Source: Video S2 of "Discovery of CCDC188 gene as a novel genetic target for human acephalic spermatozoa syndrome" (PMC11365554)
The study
The authors investigate CCDC188, a testis-expressed protein of previously unknown function, after finding a homozygous nonsense variant of the gene in an infertile man. They made Ccdc188-knockout mice with CRISPR/Cas9 and compared fertility, semen characteristics and sperm structure with wild-type mice.

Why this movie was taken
It is part of the semen analysis of the knockout mice and records the motility and morphology of live sperm from Ccdc188-knockout males. A companion movie, Video S1, shows sperm from wild-type mice. It is a single panel in transmitted light (it looks like phase contrast, but the method is not stated in the text available), with no fluorescent marker and no printed labels. The sperm were probably taken from the cauda epididymis, as for the paper's other sperm analyses, but this is not stated for the movie. The file has 212 frames; the frame interval, real duration, magnification and scale are not given.

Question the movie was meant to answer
What do sperm from Ccdc188-knockout mice look like, and how, if at all, do they move?

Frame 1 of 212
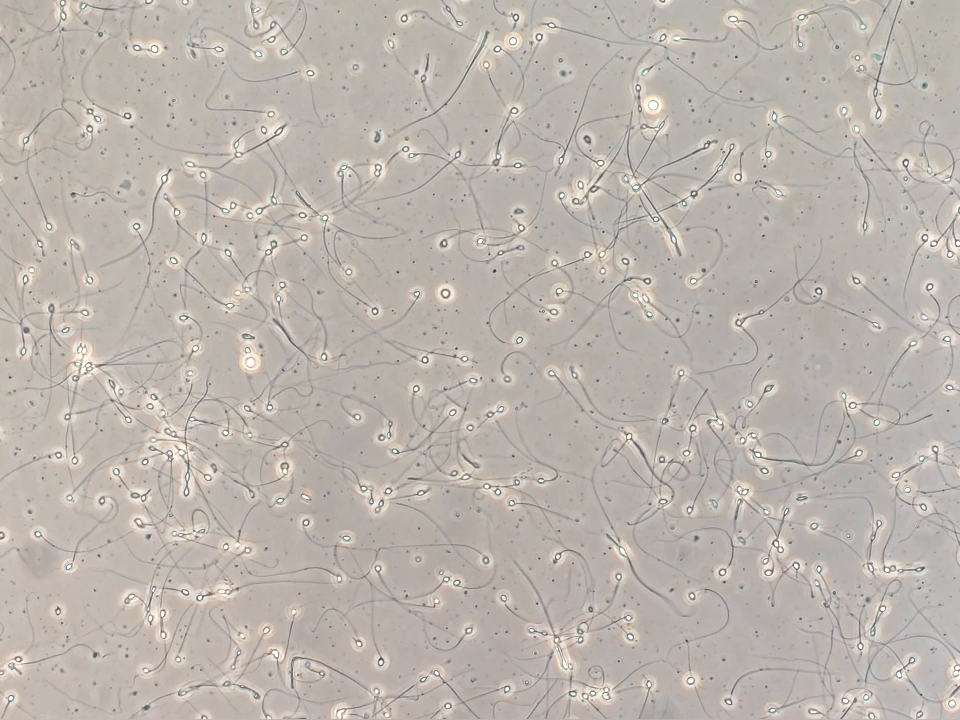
These are live sperm from males lacking CCDC188. A normal mouse sperm joins a sickle-shaped, hooked head to a flagellum of about 120 µm: a mitochondria-wrapped midpiece, then a long principal piece. Dynein motors slide the axoneme's microtubule doublets to bend the flagellum. The head-tail coupling apparatus anchors the flagellum's base to the nucleus, so the beat can push the head and its DNA forward. The movie asks whether losing CCDC188 spoils this architecture, the beat, or both.

The mutant testes clearly still build long flagella, since many slender tails cross the field. Their front ends are wrong, though: most carry a small, rounded, refractile body, and hooked heads are hard to find. These bodies are probably retained cytoplasm on headless tails rather than compact nuclei, although misshapen heads cannot be excluded at this resolution. Some tails have two such bodies separated by a short, straight stretch, perhaps a midpiece with cytoplasm at either end. A few small, dark, elongated bodies lie apart from any tail and could be detached heads. Together this favours failed head-tail attachment over failed flagellum assembly. Several tails are bunched with their tips together, so they may hinder one another. A single frame cannot show whether they beat; curved tails may be bending or simply resting.

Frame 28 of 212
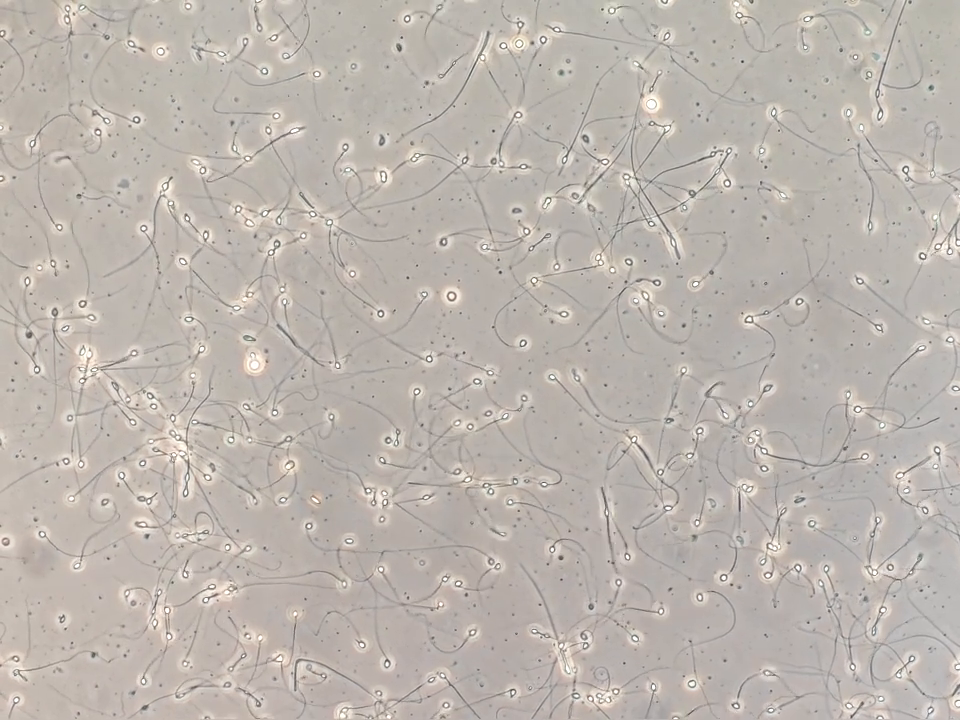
Several mutant flagella beat and swim, so losing CCDC188 has not abolished dynein-driven sliding in the axoneme. In the lower part of the field, a tail with a thick, dark front carries a refractile body a short way behind its tip. It bows, reverses its curve and straightens, and gains about one and a half tip-to-body stretches against its neighbours' drift. Near the left edge, a second thick-fronted tail goes about twice as far: its hooked front flips from side to side as it leaves a resting tail's refractile body behind. Fluid flow would carry neighbouring tails along together, so these movements need active bending.

Some tails capped by a single refractile body also move. One glides body first along a curved path, its flagellum trailing as a smooth arc, so its bends are probably small or too fast to see. Most other tails keep their curves and shift slightly together, which is probably drift, and the bunches stay put.

No hooked head is clearly being driven forward. This fits failed head-tail coupling with the motor preserved in some cells; 60% of acephalic Sun5-null mouse sperm also move (PMC5634783). Without a frame interval, beat frequency cannot be judged.

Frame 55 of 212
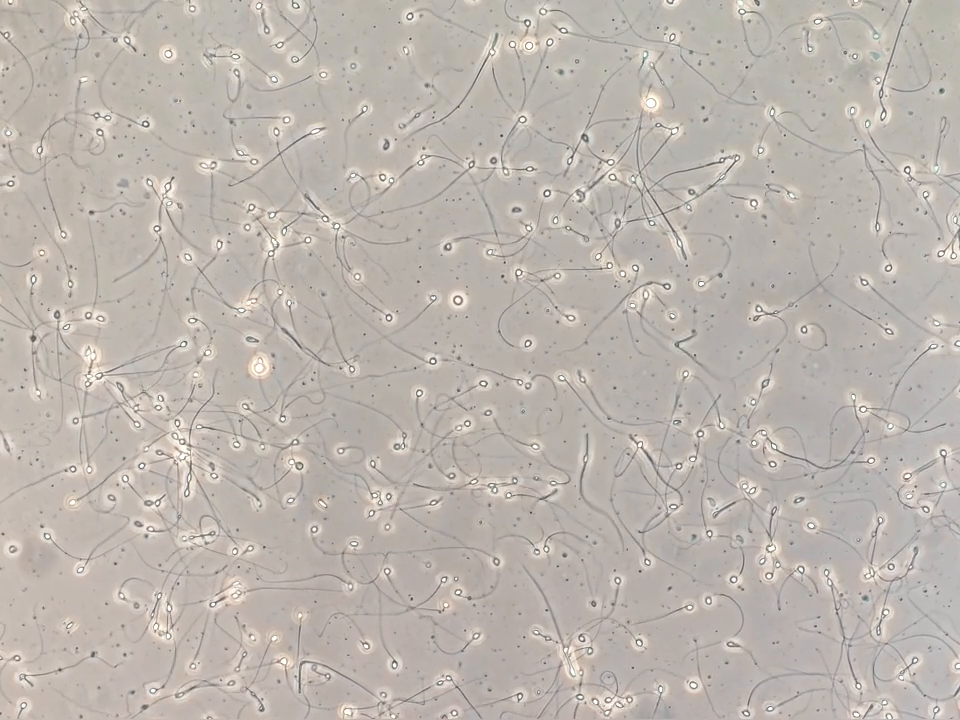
The swimming mutant tails keep making headway, with bends of very different shape. The tail with the thick, dark front bows, straightens and bows again about twice, and gains about two and a half tip-to-body stretches against the slow drift of its neighbours. A second tail advances almost as far into open fluid, led by a sharply kinked segment that opens and closes but never straightens in the sampled frames.

Neither swimmer visibly carries a hooked head; each leads with a thick shaft, probably the midpiece. On the first, the refractile body stays at a fixed distance behind the tip, close to the distance between head and cytoplasmic droplet on wild-type sperm in the companion movie. It is therefore probably this cell's own droplet, at the midpiece's end. The axoneme seems able to produce thrust without a nucleus attached, which supports failed head-tail coupling over motor loss. The persistent kink may mark a weakened or damaged hinge, possibly near the midpiece's end.

The single-capped tail keeps gliding body first round its curved path. Most other tails only drift, and the bunches remain in place.

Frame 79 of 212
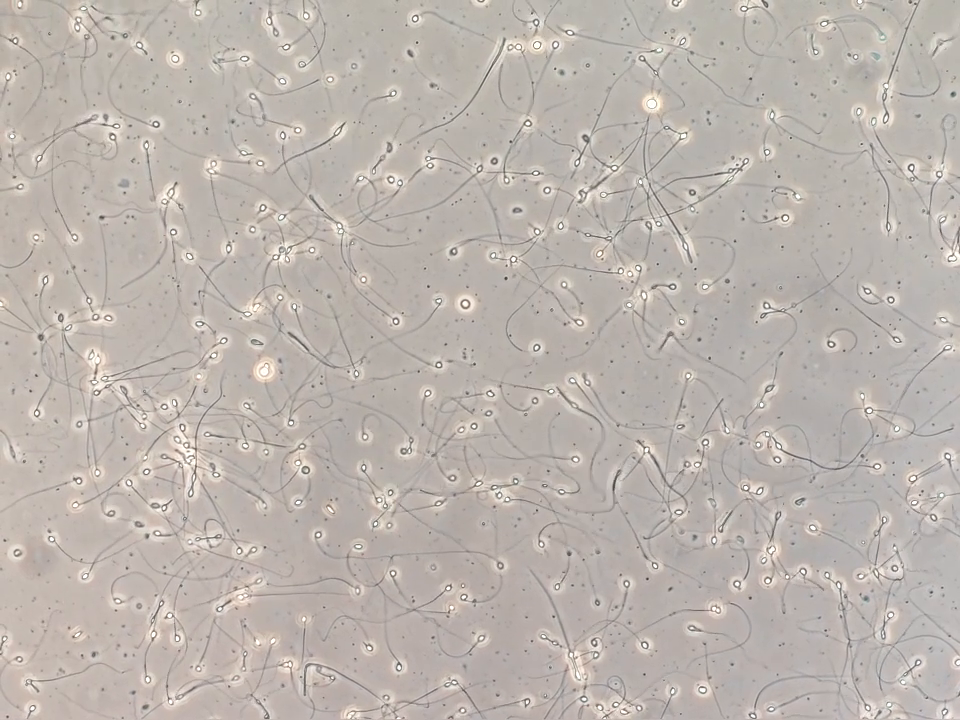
Retained cytoplasm, if that is what the refractile bodies are, does not by itself silence the axoneme, because a mutant tail with two of them swims. It rocks the short rod between the bodies from side to side, slides past a small dark body and ends on the far side, having gained nearly three rod lengths against the drift. The dark body, possibly a detached head, shifts only with the drift, so the two meet without sticking.

The swimmer with the thick front keeps alternating bowed and straighter shapes and gains more than two and a half tip-to-body stretches, as much as before. It reaches a resting tail's refractile bodies, swings its front aside and keeps advancing, so the contact deflects it rather than holding it. Another thick-fronted tail crosses open fluid behind it, its front flipping from side to side.

The kinked cell advances little, about a third as far as before, and stays kinked. Most tails merely drift, so swimming is preserved in a minority, and no swimmer visibly carries a hooked head.

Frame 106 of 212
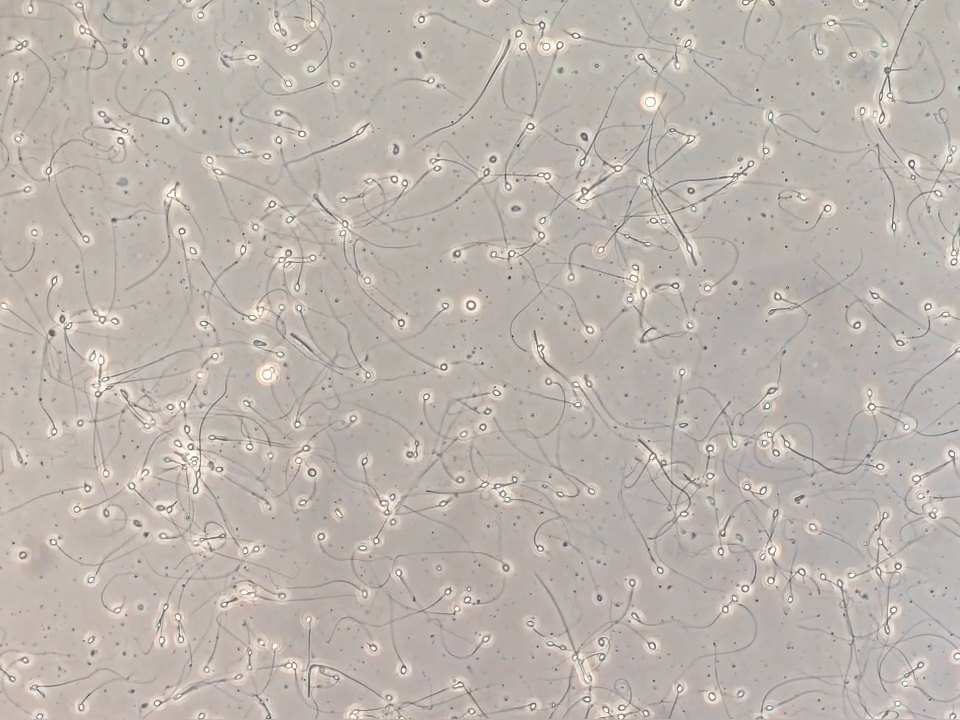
Contact with neighbours redirects the motile mutant tails but does not stop them. The thick-fronted swimmer beside a resting tail's refractile bodies swings its front round, bends sharply behind it and works past, gaining about two and a half tip-to-body stretches against the drift, close to its earlier pace. The contact therefore looks like a passing obstacle or weak adhesion rather than lasting attachment.

A second thick-fronted tail, fresh from crossing open fluid, swings its front through roughly a right angle and pushes into a bunch of nearly still tails. There it keeps changing posture among them, so active cells can end up in bunches by swimming into them.

The kinked tail flexes through about two rounds, opening to roughly a right angle and closing again, and creeps forward about half as far as the thick-fronted swimmer. A front that stays folded probably misdirects some of its thrust. The tail with two refractile bodies also keeps swimming and reaches resting tails, while the single-capped tail continues its slow curved glide.

Again, no clear hooked head leads a swimmer, and most tails only drift.

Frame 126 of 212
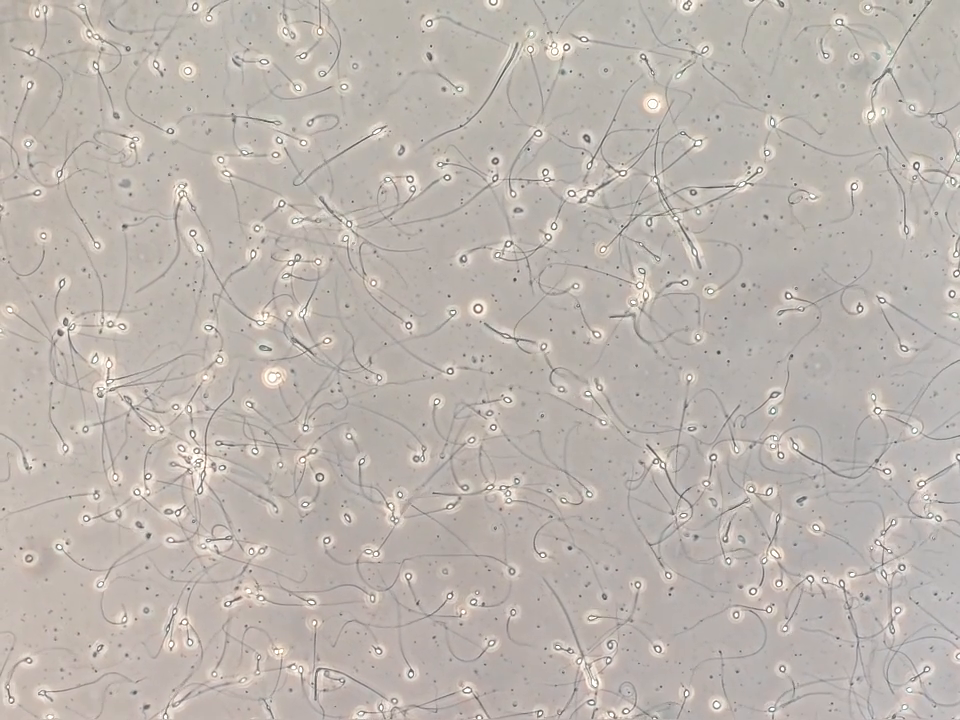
Motile mutant tails differ in how well they turn beating into travel. The thick-fronted swimmer that had been working past refractile bodies now swings its front round and heads into open fluid. It alternates bowed and straighter shapes and gains about one and a half tip-to-body stretches against the drift. Its own refractile body keeps its distance behind the tip, while a resting neighbour's body falls behind.

Another thick-shafted tail crosses open fluid in the upper left and is the fastest here: it covers more than twice that distance, with a small refractile body at its leading tip. Ahead of it, a third tail rocks its front from side to side about two or three times while its rear folds into a hairpin, yet it hardly outpaces the drift. Its axoneme clearly bends, so tethering or a poorly propagated wave could be wasting the thrust.

The tail with two refractile bodies swims on across a bunch of resting tails without sticking, so touching a bunch need not mean joining it.

No swimmer clearly carries a hooked head, and most other tails only drift.

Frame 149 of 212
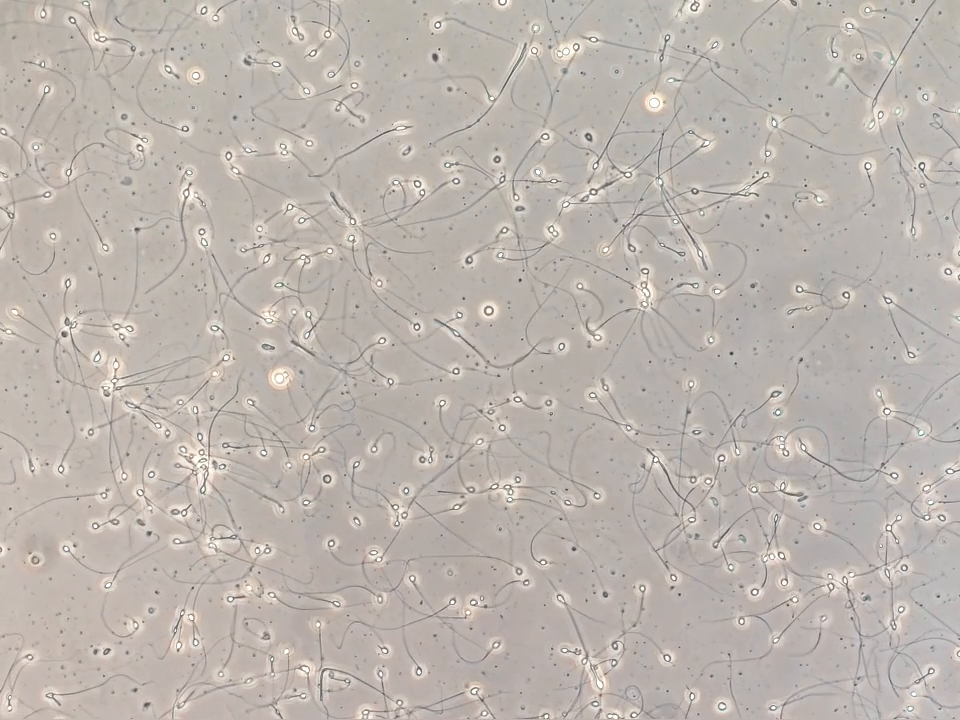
One mutant tail now shows most of a beat cycle that yields thrust. The thick-fronted swimmer in open fluid sweeps its front to one side and back, while behind it the flagellum arcs one way, passes through an S-shape and bows the other. Over this roughly single cycle it gains more than two tip-to-body stretches against the drift. That fits dynein activity alternating between opposite sides of the axoneme, although the sampling is too sparse to trace each bend backward. Its refractile body keeps its place on the shaft, whereas a second body stays behind with the resting cells.

The fast upper-left swimmer goes further still, about three such stretches, brushing past a looped resting tail; the tail ahead of it still curls its rear and moves only slowly. The kinked tail comes clear of the bunch it had been passing through, reaches a resting tail's refractile body and keeps folding and opening there, having gained about two stretches. A kink therefore does not prevent progress, and bunching need not be permanent.

Still no clear hooked head leads a swimmer, and most tails only drift.

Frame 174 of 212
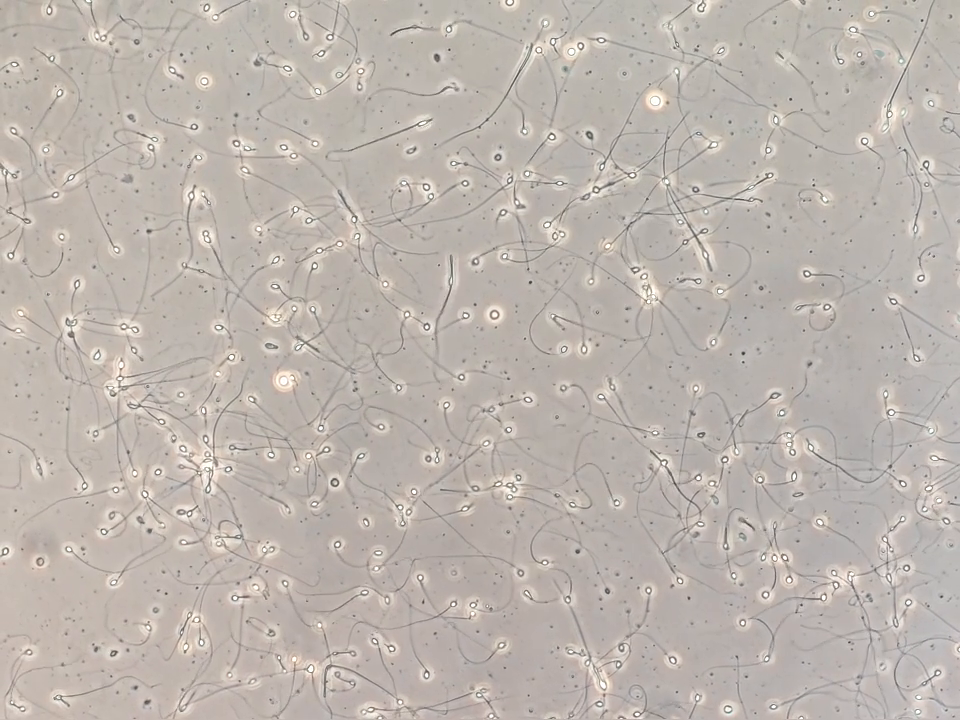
The mutant flagella can change course and refold as well as beat. The central thick-fronted swimmer straightens from its bow, then turns its front by about 45° and keeps heading the new way, gaining about two tip-to-body stretches against the drift. Its refractile body stays at the same distance behind the tip throughout the turn, as expected of its own cytoplasm. A bias of the beat to one side probably turned it, though brushing past neighbours could contribute.

The kinked tail beside a resting cell straightens more than once, refolds each time and swims into open fluid, covering about one and a half stretches. Its hook is therefore reversible bending, not a rigid break.

Two other headless-looking tails go further: the fast upper-left swimmer covers about four stretches and the tail with two refractile bodies nearly three. By contrast, the tail between them and the centre rocks its shaft through about three apparent cycles while its rear folds and reopens, yet gains little. Its motor clearly works; tethering or poor bend propagation may waste the thrust. Sparse sampling could hide faster beating.

Most tails still only drift, and no clear hooked head leads a swimmer.

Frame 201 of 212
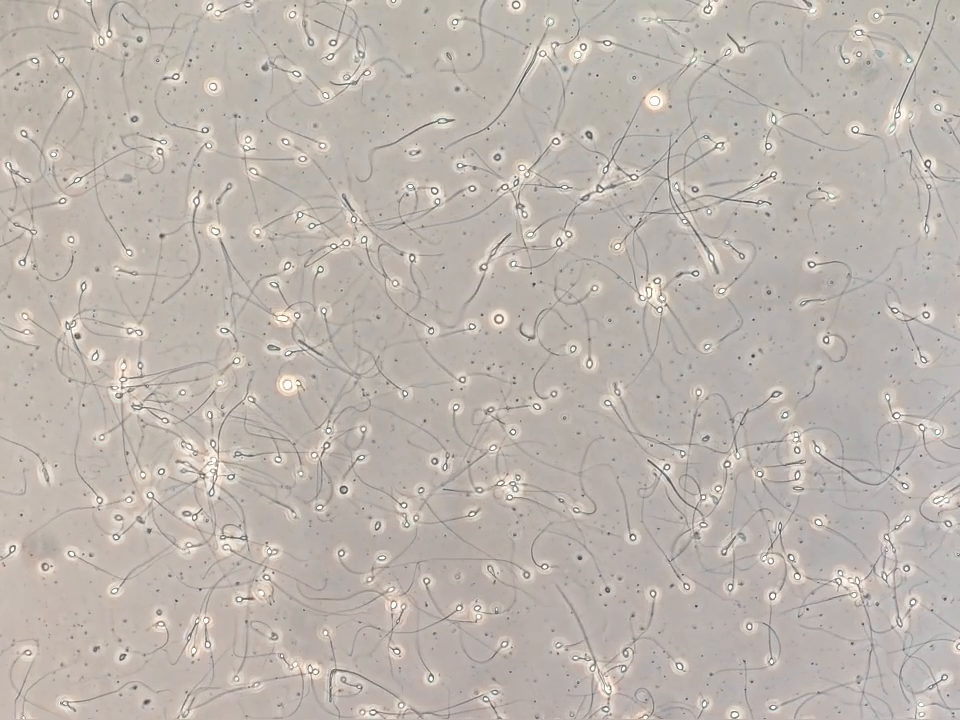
The mutant axoneme can produce bends of very different severity, and both shallow and deep ones carry cells forward. The central swimmer turns its front about 45° or more further round, then partly back, while its shaft bows and forms a gentle S. It gains more than two tip-to-body stretches against the drift, with its refractile body still fixed behind the tip. Swinging both ways suggests an alternating beat rather than a permanent one-sided bias, so its earlier turn may have been partly this oscillation.

The kinked tail folds almost into a hairpin, opens and hooks again, and still gains about one and a half stretches, turning as it goes. Such reversible folding argues against a rigid break, although a weakened hinge remains possible. The tail with two refractile bodies goes furthest of these three, its leading rod swinging from side to side. Another thick-fronted tail swims into a cluster of resting tails near the top and keeps moving among them.

The upper-left tail still rocks its shaft, curls and uncurls its rear and only edges forward.

Most tails still only drift, and no clear hooked head leads a swimmer. The combination remains best explained by failed head-tail coupling with a working motor in a minority.

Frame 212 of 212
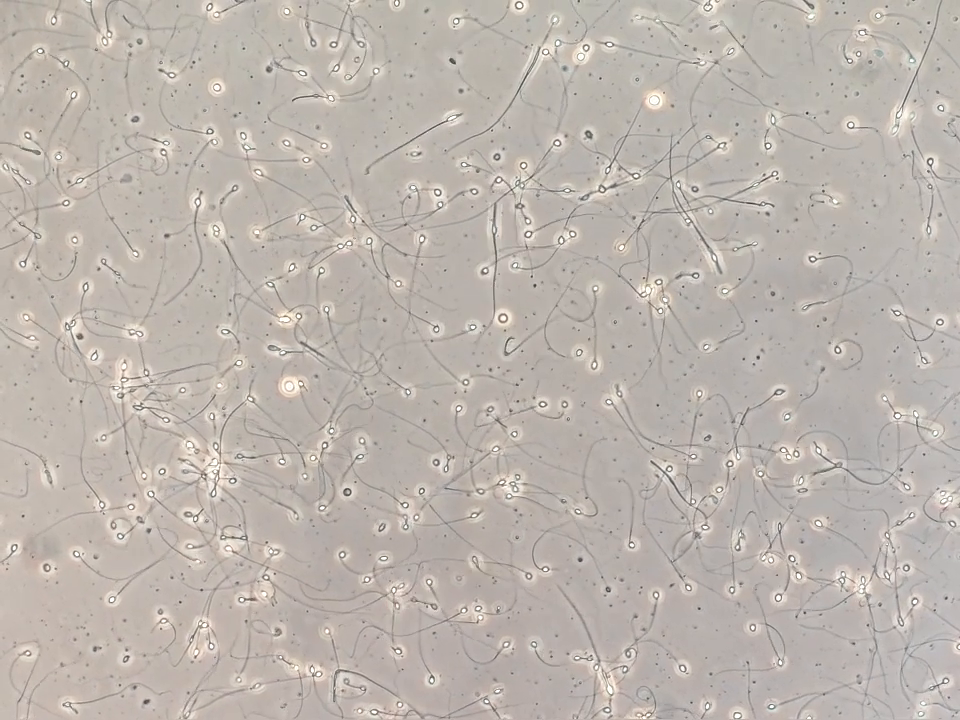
The mutant axonemes keep beating to the end of the movie, and bend shape alone does not decide how far a cell travels. The central swimmer straightens from its bow and gains about one tip-to-body stretch against the drift. It passes a resting neighbour's refractile body, which falls behind, while its own body stays in place on the shaft, as it has throughout. That constancy makes it almost certainly part of this cell, probably a cytoplasmic droplet at the end of a midpiece.

The kinked tail opens and refolds about twice and gains about as much, so its fold remains reversible and does not abolish thrust. The tail with two refractile bodies swings its leading rod and turns, with a smaller gain. The upper-left tail repeatedly curls and straightens its rear and creeps on as slowly as before, consistent with tethering or wasted thrust. A thick-fronted tail that had entered the cluster near the top comes out on its far side, so resting tails do not trap it.

Most tails only drift, and no clear hooked head leads a swimmer. The movie supports failed head-tail coupling with a working motor in a minority; confirming headlessness needs a DNA stain or ultrastructure.

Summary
Sperm from males lacking CCDC188 still build long flagella, and some axonemes still beat. Most tails end in one or two rounded refractile bodies, probably retained cytoplasm, and attached hooked heads are hard to find (frame 1). In acephalic Sun5-null mouse sperm, similar round ends are cytoplasm without chromatin (PMC5634783). This suggests that the head-tail coupling apparatus fails to hold the nucleus to the tail.

Swimming shows already by frame 28. One thick-fronted tail carries its own refractile body a fixed distance behind its tip from first frame to last. It gains about two of those stretches every 25 frames or so, beating roughly once per 23 frames (126–149), and is deflected but hardly slowed by neighbours (55–126). A kinked tail folds and reopens throughout and covers roughly two-thirds as far. A tail with two bodies swims steadily from about frame 50 to the end, and another crosses the upper left fastest (106–174). A few single-capped tails glide slowly, body first, on curved paths. One upper-left tail curls its rear with little gain. Most tails only drift. Real time and speed are unknown because no frame interval is given.

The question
The movie answers largely. Ccdc188-knockout sperm look mainly like tails without hooked heads, whereas in wild-type Video S1 most tails carry a hooked head on a thick midpiece. A minority move: only about 8% of the refractile bodies that could be followed shifted by more than roughly a midpiece length per 50 frames against the drift, an estimate that can miss fast swimmers. Strong change between frames three apart covers about four times more of the field in Video S1, if both were recorded at the same rate and density. So motility is clearly reduced but not lost. The acephalic reading is likely but not proven here: the optics cannot separate cytoplasm from small, abnormal heads or show the coupling apparatus. An independent Ccdc188 knockout found 100% acephalic cauda sperm and greatly reduced motility (PMC11736427).

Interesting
1. The best swimmers lead with a thick, midpiece-like stretch, whereas most resting tails end directly in a refractile body. In the independent knockout only 2.7% of sperm kept a mitochondrial sheath, because flagella broke between midpiece and principal piece (PMC11736427). Retaining the midpiece may therefore decide which tails swim, and glycolysis in the principal piece (PMC9445201) might power the slow gliders. Confidence is moderate: the association is seen in a few cells, and mitochondria are not labelled. Mitochondrial and DNA dyes with single-cell tracking would test it. Refractile bodies themselves do not prevent swimming, since good swimmers carry one or two.

2. One active tail folds into kinks or hairpins and reopens throughout, yet keeps advancing. Its flagellum may have a weak hinge, perhaps near the midpiece's end, where breakage was reported. Reversible folding is certain; its cause is not. High-speed imaging, with electron microscopy of the midpiece–principal piece junction, could test this.

3. Tails bunch with their ends together, and bunches persist, but swimmers enter and pass through them (79–212). Wild-type sperm in Video S1 also form a bunch, so bunching is not evidence for sticky exposed bases. Counting bunches in samples prepared identically, after dilution or gentle shear, would show whether the mutant differs.

